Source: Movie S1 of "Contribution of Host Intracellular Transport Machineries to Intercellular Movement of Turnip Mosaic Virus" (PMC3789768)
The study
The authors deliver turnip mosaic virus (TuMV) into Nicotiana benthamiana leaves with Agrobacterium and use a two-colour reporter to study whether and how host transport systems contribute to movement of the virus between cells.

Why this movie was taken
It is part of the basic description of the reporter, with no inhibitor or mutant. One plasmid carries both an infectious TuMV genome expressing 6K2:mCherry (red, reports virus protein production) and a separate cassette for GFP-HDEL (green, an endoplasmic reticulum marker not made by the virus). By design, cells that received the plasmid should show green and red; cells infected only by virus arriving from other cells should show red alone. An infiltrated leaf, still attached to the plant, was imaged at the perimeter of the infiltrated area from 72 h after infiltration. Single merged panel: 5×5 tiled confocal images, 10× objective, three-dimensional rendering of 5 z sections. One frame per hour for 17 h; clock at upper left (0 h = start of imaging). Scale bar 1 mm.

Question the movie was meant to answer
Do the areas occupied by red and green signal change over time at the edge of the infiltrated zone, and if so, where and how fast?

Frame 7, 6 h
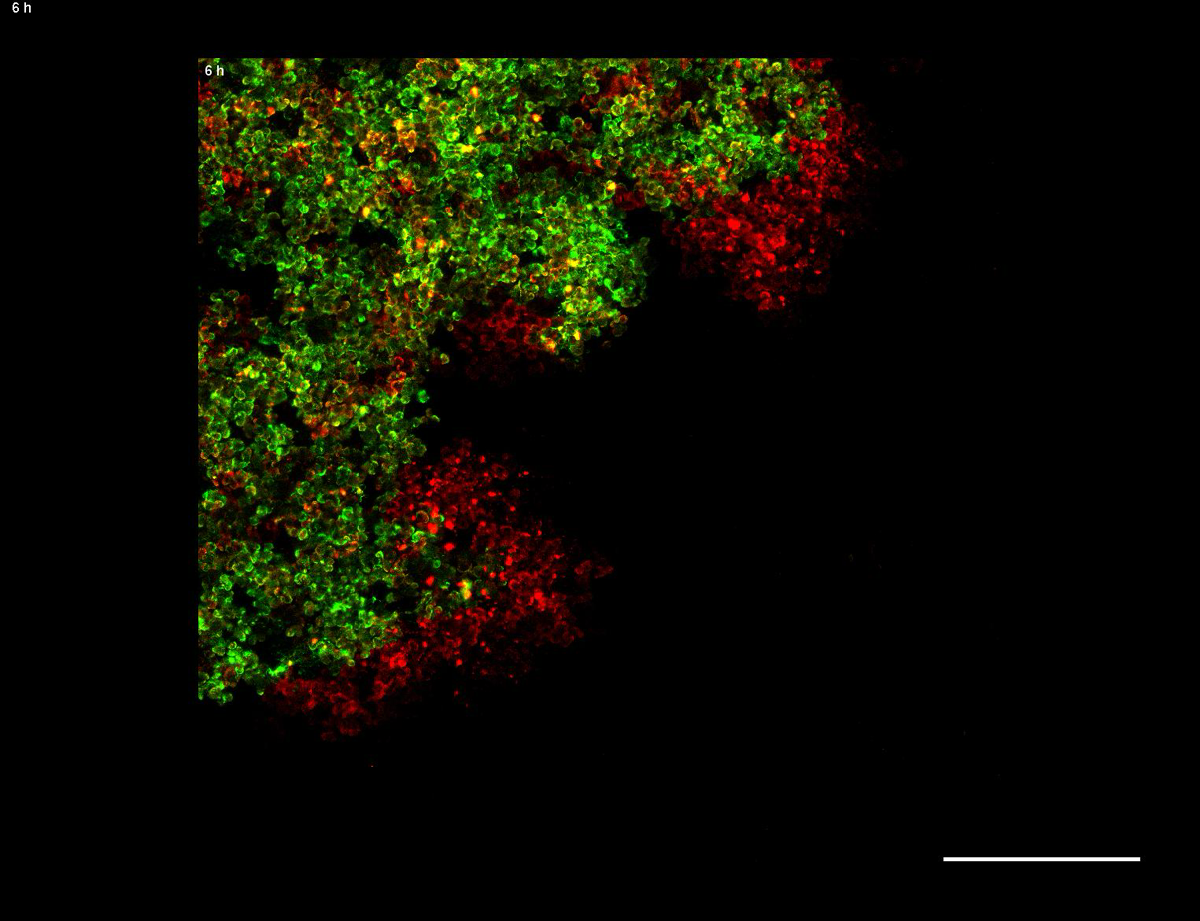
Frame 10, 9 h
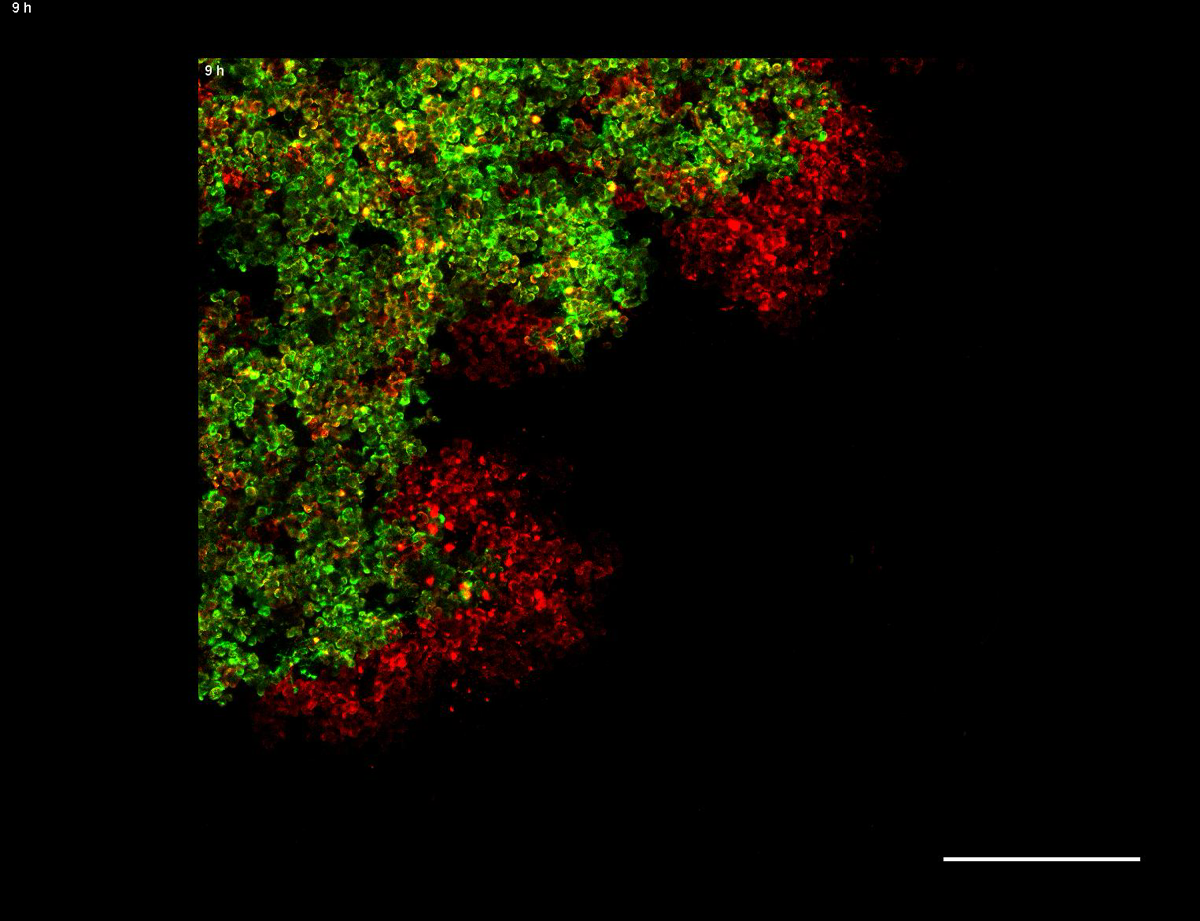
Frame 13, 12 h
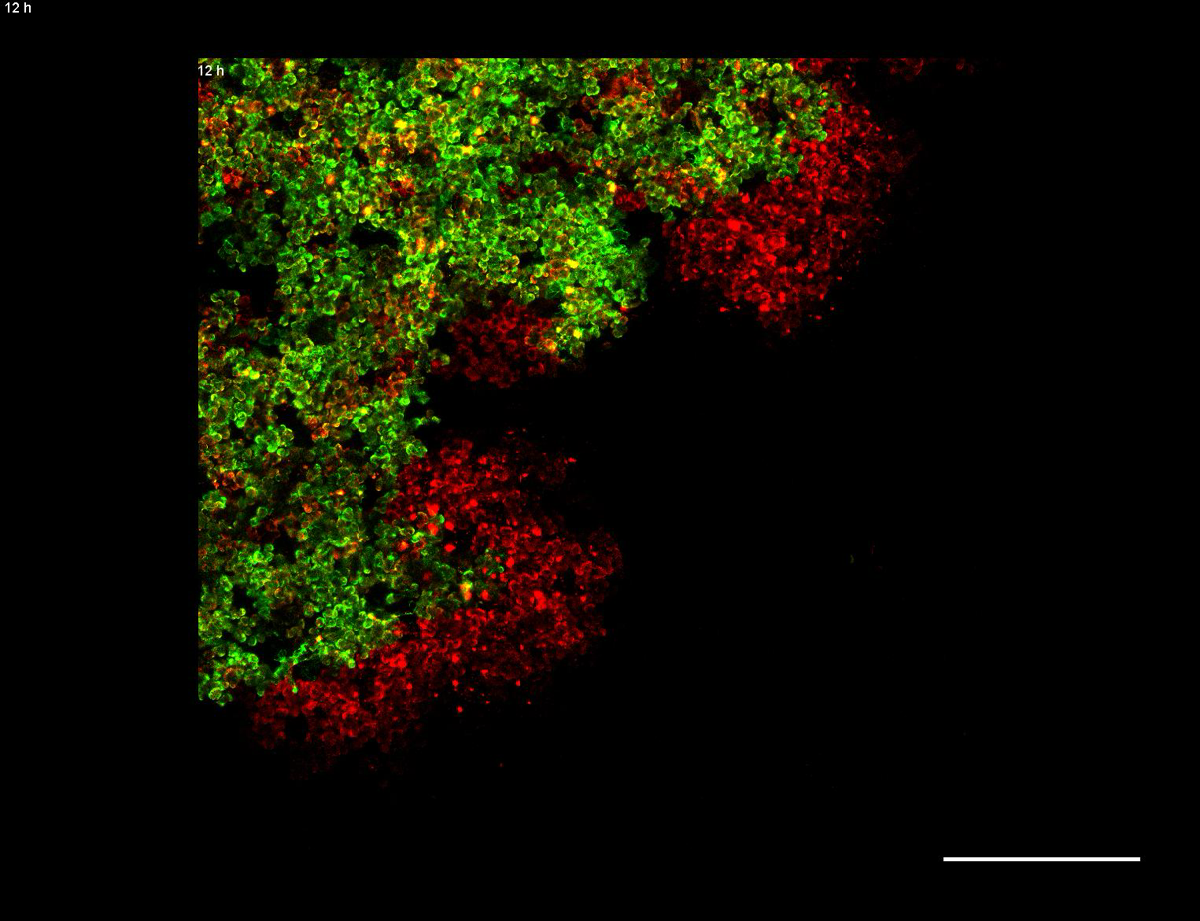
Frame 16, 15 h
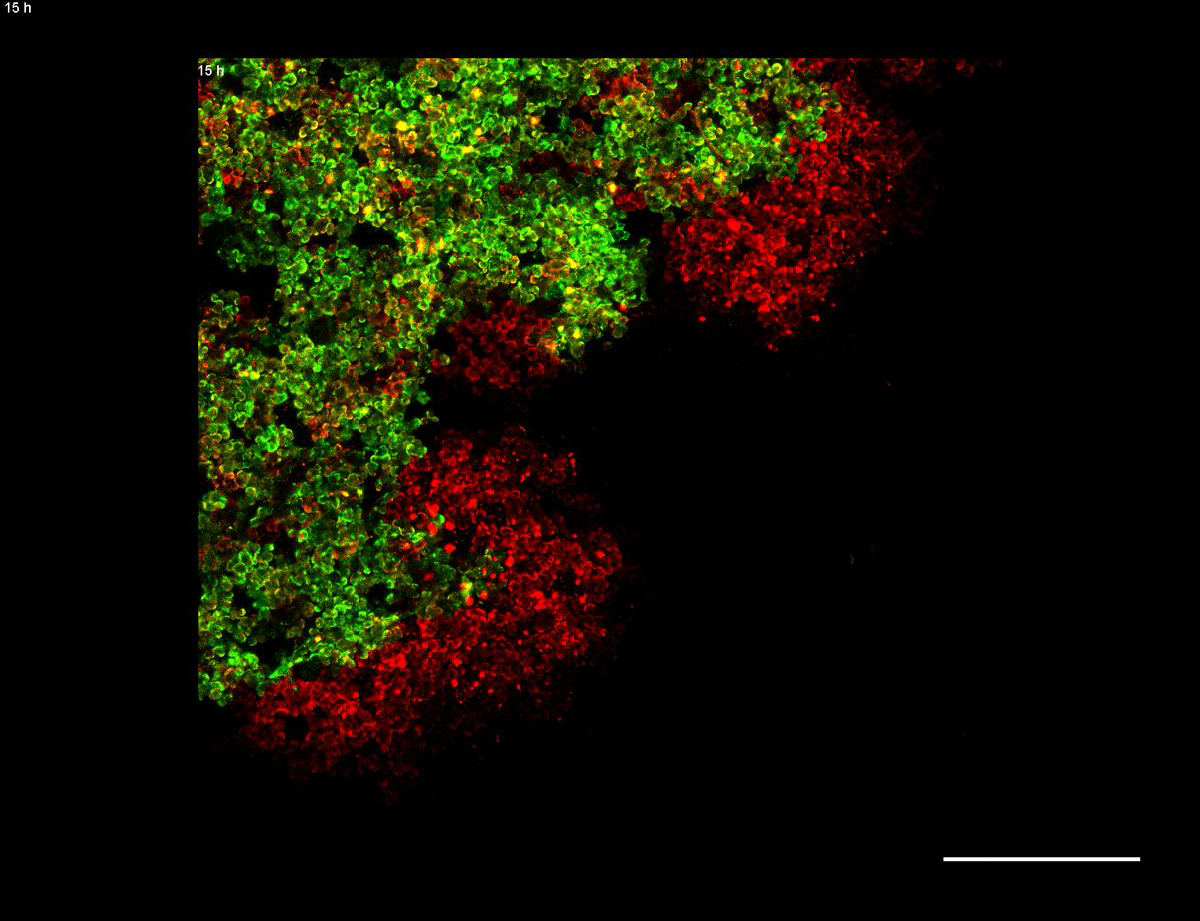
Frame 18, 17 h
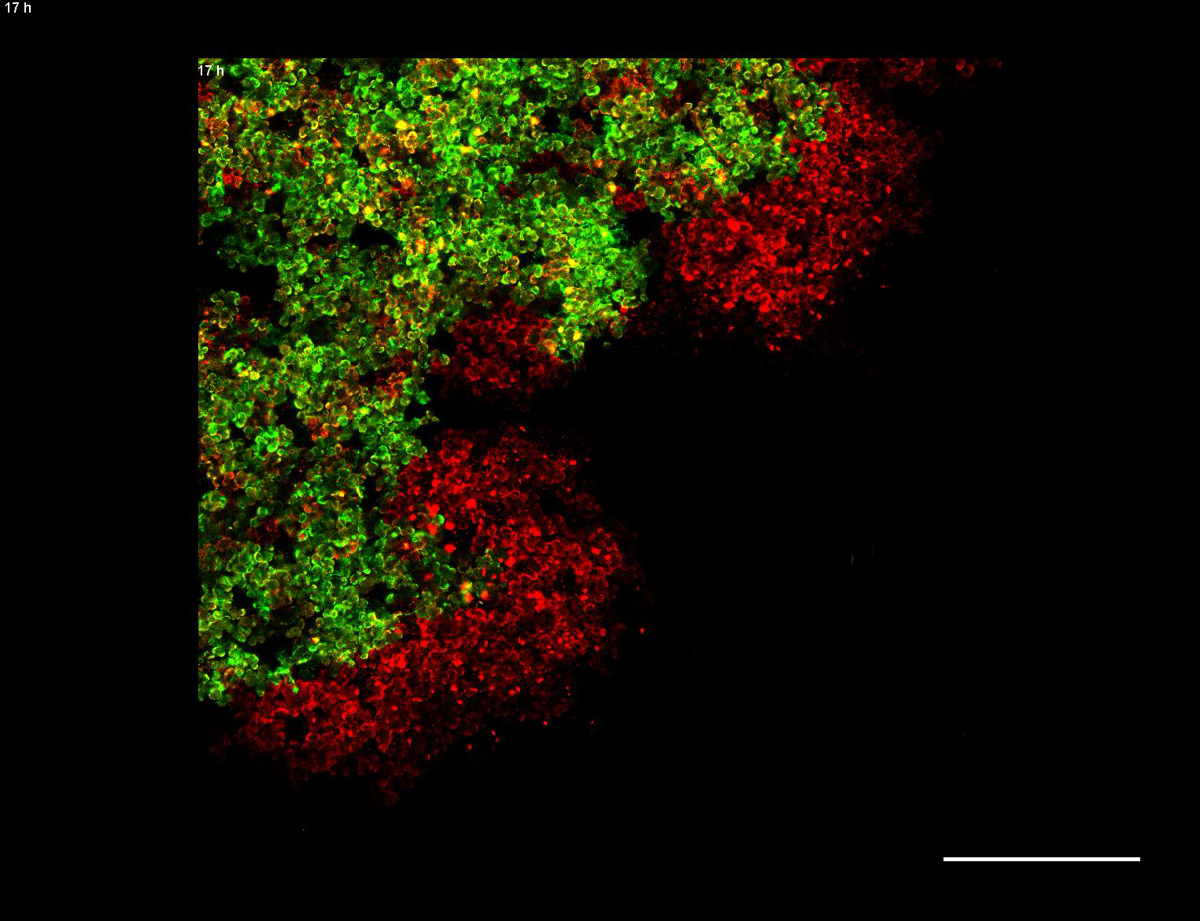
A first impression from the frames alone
Compact bright 6K2:mCherry spots at or ahead of the front break the dim-edge, bright-interior pattern. Seen: most of the front consists of dim, cell-sized patches that brighten later. A few spots much smaller than a mesophyll ring are already bright at or beyond the dim fringe. Examples are spots below the underside from about 6-8 h, and a spot at the tip of the upper arm that stays in place from about 12 to 15 h. Established: 6K2 forms compact perinuclear bodies as well as small vesicles, and epidermal cells are larger than the mesophyll cells below them. Inference: the spots could be single compact viral bodies in sparsely labelled epidermal cells, so infection in that layer may run ahead of the mesophyll. They could also be guard cells, unusually fast-replicating cells, or autofluorescent objects. If the first reading holds, the flattened stack hides two fronts moving at different speeds.

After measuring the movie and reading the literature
Compact red viral spots precede the infection front
Along parts of a spreading plant virus infection, small bright red spots show up in tissue that still looks uninfected, about six hours before it turns red around them; which cell layer they lie in could not be tested.

What cannot be tested comes first: this movie is a flattened stack without nuclear, wall or spectral information, so the cell layer of any spot is unknown. No other movie exists.

The observation itself holds. At the edge of the spreading TuMV infection, most new red appears as dim ring-shaped cells that brighten in place. Elsewhere compact red bodies appear first. With a strict definition I count 24 sites in this leaf after removing a fibre and an edge patch: 10 under the lower patch, 10 at the upper-right patch, 4 elsewhere, none in the left sector. At all 14 sites first seen by frame 12 the surrounding tissue became mostly red 4-9 h later, median 6 h. At 15 of 20 sites first seen after frame 1 the place was previously nearly dark. Under the lower patch a spot leads even the faintest diffuse red in 15 of 18 frames, against 0 of 18 in the left sector.

Several results limit this. Dark points matched for distance from the front also filled in, after a median 8 h; spots were sooner at 11 sites and later at 4, too few to claim that a spot foretells earlier infection. Leading spots exist at 0 h. The arm-tip spot lies in tissue already one-fifth red. One named kind of candidate, a fixed speck, is debris.

Spots are less static than rings: local correlation 0.34 against 0.87-0.92, while the fixed speck gives 0.89-0.98. Yet of 19 strict hourly links only 9 lie within 120 um and 10 have no near match. Movement and turnover are therefore not separated.

The favoured identity is a viral factory beside the nucleus of an epidermal cell. Fig 1C shows one, and the nearest opened paper, PMC3885808, uses it as the infection marker. This is inference. Among six control panels only Fig 2A clearly shows such bodies beyond the red zone. Bodies in mesophyll cells remain possible.

A faster epidermal front is a further step that the data do not support or exclude. Dim signal is clipped to black, so packed protein would show before spread protein even if both layers were infected together.

The passages of the source paper that I read report area growth and one cell per three hours, based on epidermal cell size, and no leading spots. My ten searches found no comparison of layer fronts for TuMV, but covered only open titles and abstracts. New here is the count and timing in one leaf. The original z planes, with a nuclear marker, would decide.

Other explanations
(a) Detectability (about 0.6 as the reason for the lead; compatible with the favoured identity): infection reaches layers together, but packed protein crosses the display floor before spread protein. For: background is exactly zero and compression is visible; matched dark points also fill in, only slightly later. Against: no strong evidence.
(b) Compact bodies in mesophyll, same layer as the rings (about 0.3). For: interior rings hold bright bodies. Against: spots less static than rings, but turnover could explain that.
(c) Guard or other small cells (about 0.1). For: some stay put, such as the arm tip. Against: most sites shift or vanish.
(d) Autofluorescent or surface objects (about 0.05 for the 24). For: the fixed speck and a fibre are such objects. Against: the 24 are red-only, near the front, and 14 of 14 early ones are followed by infection.
(e) Drift or noise: rejected; drift removed, spots reach 100-255 on near-zero background.

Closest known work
Nearest opened: PMC3885808 (passages): in TuMV-infected epidermal cells 6K2 forms a large perinuclear structure, used as an infection marker, and vesicles enter neighbours. Same kind of body; differs in having no front timing or layers in the passages read. PMC3789768 (source, opened): same movie, spots not reported in what I read. PMC3937225 (passages): TEV counted in mesophyll protoplasts, spatial information lost; epidermal foci mentioned; layer fronts not compared in the passages read. Not opened, abstract openings only: PMC6827988 (viroid, epidermis-to-palisade step), PMC3560349 (X-bodies as factories). Left as new: only the count and timing of isolated spots ahead of the visible front in this one leaf.

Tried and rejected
A check's front mask overstated leads; replaced by three thresholds plus a control sector. A check's lag test was too loose (median 0 for spots and controls); replaced by the strict count with matched dark points, which gave only a weak difference, 11 sooner against 4 later. My earlier claim that the spots roam within large cells is withdrawn to 'move or turn over'. A 6-8 h onset, the fixed speck, the fibre and the top-edge patch were rejected. Checks gave no output and were rerun as 24 and 31.

